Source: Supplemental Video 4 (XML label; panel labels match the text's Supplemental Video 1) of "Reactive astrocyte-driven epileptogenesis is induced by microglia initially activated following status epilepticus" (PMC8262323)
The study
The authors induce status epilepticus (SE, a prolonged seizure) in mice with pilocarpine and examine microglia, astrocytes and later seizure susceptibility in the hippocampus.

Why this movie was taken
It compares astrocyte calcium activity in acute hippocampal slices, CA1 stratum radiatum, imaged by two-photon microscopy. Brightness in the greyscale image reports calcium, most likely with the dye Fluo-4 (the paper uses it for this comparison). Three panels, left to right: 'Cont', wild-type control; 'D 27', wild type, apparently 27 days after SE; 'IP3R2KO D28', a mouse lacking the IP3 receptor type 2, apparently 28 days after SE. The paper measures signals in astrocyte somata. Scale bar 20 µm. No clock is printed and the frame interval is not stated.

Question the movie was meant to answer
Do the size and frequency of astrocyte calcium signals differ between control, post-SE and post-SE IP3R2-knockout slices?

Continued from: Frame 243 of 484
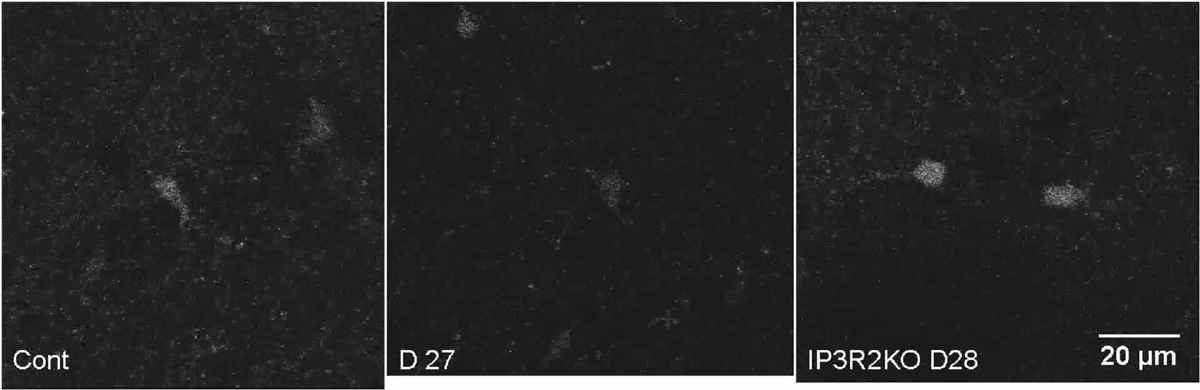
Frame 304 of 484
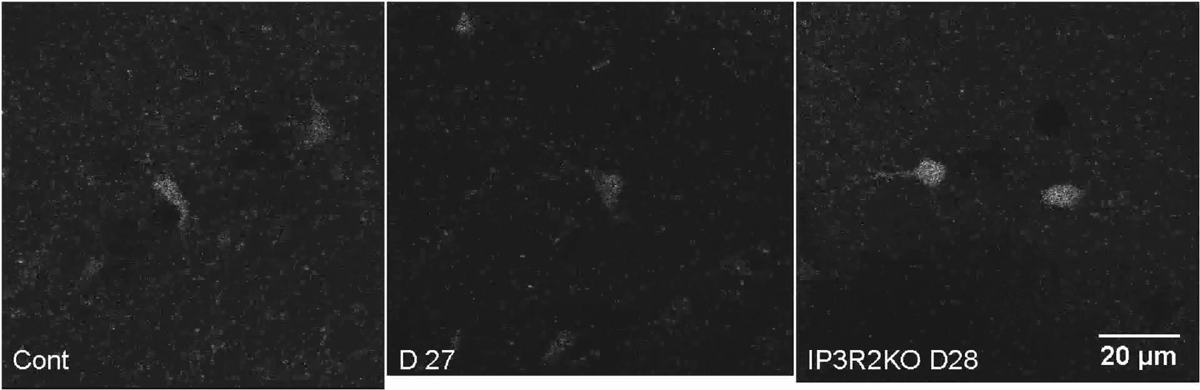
The astrocytes in all three slices give no full somatic signal for these roughly sixty frames; all stay near resting calcium.

In the post-SE slice, the central soma rises slightly from about frame 297, to some 1.4 times its resting level over the neuropil, and is still a little raised at 304, but it does not jump as near frame 111. The lower-edge soma only flickers. The small rise probably reflects a few IP3 receptors opening without the release becoming regenerative. Post-SE activity in this slice therefore comes in episodes separated by long quiet, probably because IP3 has fallen too low to open enough receptors. A short recording could over- or underestimate its frequency depending on when it begins.

The control astrocyte that fired at frame 113 remains a faint patch. The elongated one dims a little over this stretch and turns up only in the last frame.

Knockout somata hold steady too. The long process of one becomes clearer over frames 294 to 297 and stays so, with no change in its soma, which may be local calcium entry or a slight focus change. Somatic silence fits lost IP3R2 release, but the wild-type slices are also quiet now, so this stretch adds little to that case.

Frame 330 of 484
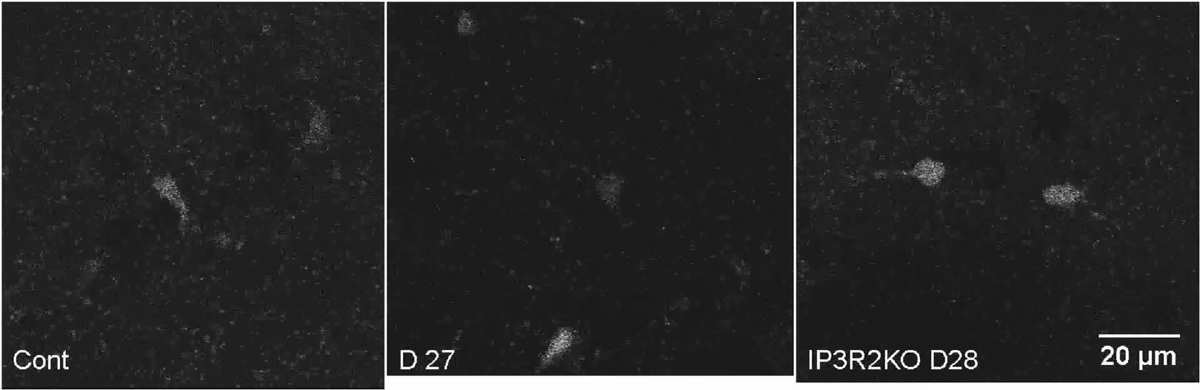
The lower-edge post-SE astrocyte is firing another full somatic calcium signal, ending that slice's long quiet. Its soma is at rest at frame 329 and about six-fold higher over the neuropil at 330, with the tapering base of a process also filled. A rise completed within one frame, steeper than the one before frame 104, points to regenerative store release, most likely through IP3R2. The small rise at frame 227 therefore did not leave the cell unable to fire. About 225 frames separate its two steep rises, against roughly 90 between the first two episodes, so its firing is irregular.

The central post-SE astrocyte lets its own small rise fade by about frame 310 and has not joined. Last time it jumped about seven frames after this neighbour, so the next frames will test that sequence.

The elongated control astrocyte steps up at frames 304 to 305 to about 1.4 times its previous level, soma and tapering end together, and holds this while easing a little by 330. This may be a small, sustained calcium rise, though a slight return into focus could look similar. The faint control soma stays at rest. Knockout somata remain steady while their processes flicker, now a slightly more useful contrast.

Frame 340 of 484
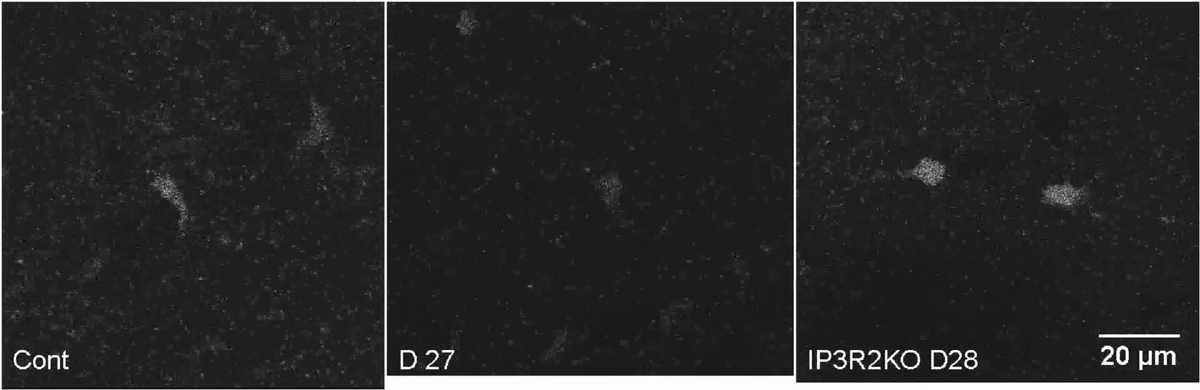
The lower-edge post-SE astrocyte has already cleared its third full signal, making it a brief spike. Its soma stays high through frame 332, eases at 333, falls steeply by 335 and is close to rest by 338, while the upper astrocyte barely changes, so a focus shift is unlikely. Release probably shut off within a few frames, as IP3 receptors closed, letting pumps restore calcium quickly. The same cell took about fifteen frames to recover from its peak in the opening episode, so slow recovery there, and perhaps in other cells, probably includes continued release and not just slow pumping.

The central astrocyte does not follow, even ten frames on, so the earlier seven-frame sequence is not obligatory and may have been coincidence.

Control somata give no spike. Knockout somata hold steady as their processes fade.

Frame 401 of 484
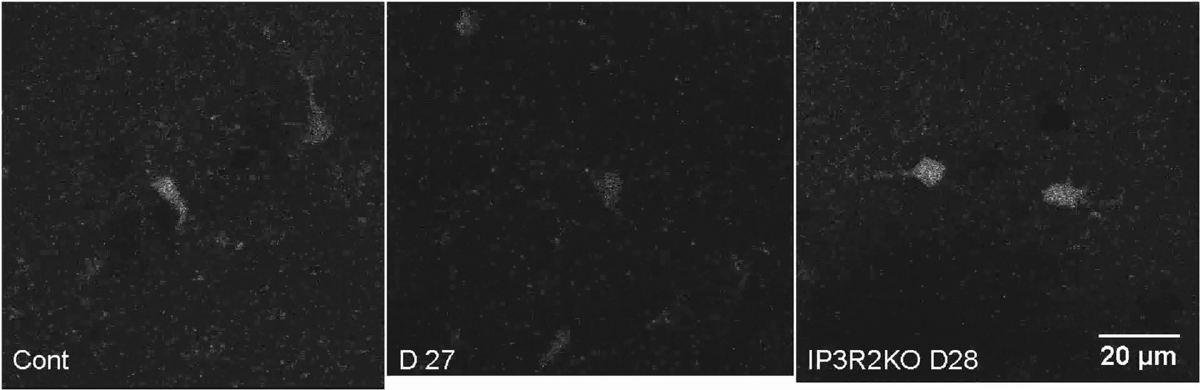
The elongated control astrocyte fires a clear somatic calcium signal. Its soma and tapering end begin to brighten at frame 369, are near maximum by 372 and highest at 378, at almost twice their resting level over the neuropil, then decline over about 25 frames and are nearly recovered by 401. A rise within about four frames with slow decay suggests store release, though its relative size is much smaller than the signal near frame 113. The faint control soma stays at rest, so a slice-wide focus shift is unlikely.

Earlier, a small patch between the elongated and the broad control somata lights up at frames 349 to 350 and fades by about 355, and the broad soma brightens modestly with it, peaking at 352. This is probably a signal in that astrocyte's processes that reaches its soma only weakly.

The lower-edge post-SE astrocyte gives small rises around frames 387 to 390 and 396 to 399 that never become full spikes; the central cell stays at rest. Knockout somata hold steady, but the far part of one knockout process brightens over frames 366 to 378 and drops by 380. With no somatic change, this is probably local calcium entry independent of IP3R2.

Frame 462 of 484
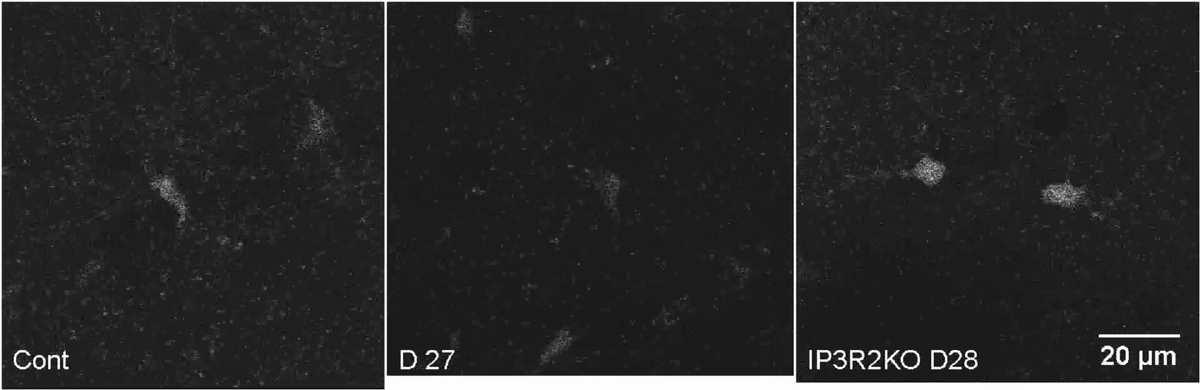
The lower-edge post-SE astrocyte has fired a fourth full somatic calcium signal, this time a prolonged one. Its soma is at rest at frame 440, rises within two frames to its peak at 442, holds a shoulder through 450 with a slight second crest, drops by 453, then creeps up again to 462. The steep start fits regenerative store release, probably through IP3R2; the shoulder and later creep suggest that IP3 lingers and release keeps restarting weakly, unlike the clean spike at 330. About 110 frames separate these two rises, roughly half the previous gap, so its firing remains irregular. A small rise near frame 407 stayed below that scale.

The central astrocyte brightens slightly at frames 445 to 452, a few frames after its neighbour, to about 1.5 times its resting level. Weak coupling or shared input could do this, but the response is far below a full signal and was absent after 330.

Control somata show no new signal, but the fine neuropil below the broad soma brightens at frames 404 to 409, where it did near frame 95, and fades. In the knockout, a beaded process about 20 µm from one soma brightens at frames 430 to 441 with no somatic spike, so local signals persist there.

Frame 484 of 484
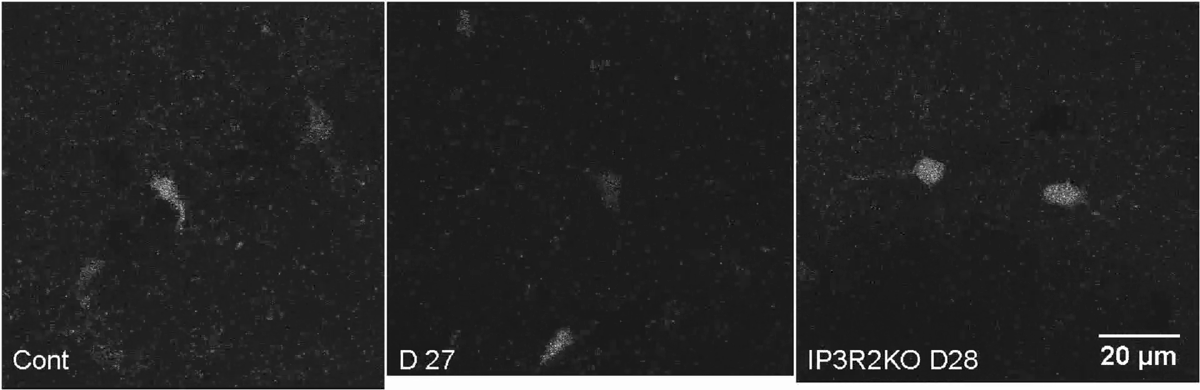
The faint control astrocyte that fired near frame 113 gives a second somatic calcium signal. Its soma starts up at frame 475, peaks at 477 to 478 and is mostly recovered by 480, so release probably stopped within a few frames. Its first signal took about fifty frames to clear, so one resting astrocyte can make long and short signals, probably depending on how long IP3 stays high. Signal then appears along its curved process, reaching roughly 20 µm from the soma by 482 to 484, probably calcium in its outer branches. The elongated neighbour brightens gradually over the same frames, from about 473 to 482, by roughly a third over the neuropil, and is still raised at the end; the shared timing hints at common input or coupling.

The lower-edge post-SE astrocyte turns its slow creep into a distinct pulse peaking at frame 467, returns to rest by about 478, then rises sharply at 483 to 484, a signal that the movie's end cuts off. The central cell stays at rest.

Knockout somata finish without one clear transient, while both wild-type slices fired repeatedly. This fits somatic signals needing IP3R2, including after SE. Post-SE cells fired more often here, but so few cells only illustrate that difference.

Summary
Astrocytes in stratum radiatum signal by releasing stored calcium. In astrocytes generally, IP3 opens receptors on the endoplasmic reticulum, calcium promotes further opening, and pumps then restore rest. Wild-type somata fit this cycle, with steep rises and usually slower recoveries.

In control, one faint astrocyte fired at frame 113, held its peak to about 121 and cleared by about 167, then spiked briefly at 477. Its elongated neighbour fired once, from 369 with a peak at 378, after a small step at 304, and was rising again at the end. Fine processes near a third cell signalled locally near frames 95, 350 and 407.

In the post-SE slice, the central astrocyte was already elevated at the start and peaked at frame 6. From 111 it oscillated for about 80 frames, with some nine peaks, reaching rest by about 215. The lower-edge astrocyte peaked near frames 16, 105, 330, 442 and 467, and was rising again at 484, with smaller rises between. Long quiet stretches separated these episodes.

Neither knockout soma gave a clear transient; the largest brightening was about a fifth over the neuropil. Its processes did signal locally, most clearly near frames 48, 171, 377 and 433.

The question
The movie answers partly. For frequency, two post-SE somata gave about eight clear signals or episodes, one of them a train of about nine pulses; two control somata gave three, plus one still small at the end; the knockout gave none. Another movie of the study points the same way: one of three control somata followed fired, three times, and all three post-SE somata fired, about nine times in total. This fits greater activity after SE and a need for IP3R2, but so few cells cannot establish either. Other work is not unanimous: in rats after SE, calcium events in CA1 stratum radiatum astrocytes were smaller with unchanged overall frequency (PMC6028739).

Size is not clearly different. Relative to its own resting level over the neuropil, the faint control soma rose about ten-fold, the two post-SE somata seven- to eight-fold and the elongated control soma about two-fold; these ratios depend on background and display scaling. The missing knockout somatic signals are the clearest contrast, though there is no knockout without SE for comparison, and silent, unseen cells could be uncounted.

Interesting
1. The central post-SE astrocyte oscillated instead of holding a plateau, with peaks every eight to eleven frames between about 146 and 190. Such a train could be scored as one event or nine, which changes the measured frequency. Oscillation: confident; cause, cycling of IP3 receptors while IP3 stays raised: likely but not shown. Test with controlled IP3 uncaging, and with external calcium removed to test the role of refilling.

2. Knockout processes gave brief local signals without their somata. IP3-independent microdomain signals are known in these mice (PMC4228853), so a count restricted to somata would miss what remains. Moderately sure, since the signals are faint. Test by removing external calcium and by imaging with a membrane-targeted indicator and a reference dye for focus.

3. Neighbouring astrocytes sometimes rose close together but did not reliably recruit one another. The central post-SE cell jumped seven frames after its neighbour near 104, rose only slightly after 442 and not at all after 330; two control cells rose together near 475 but not at 113. Coupling may be weak, or inputs partly shared. Low to moderate confidence. Test by stimulating one cell with and without gap-junction blockers, and by dye-coupling after SE.

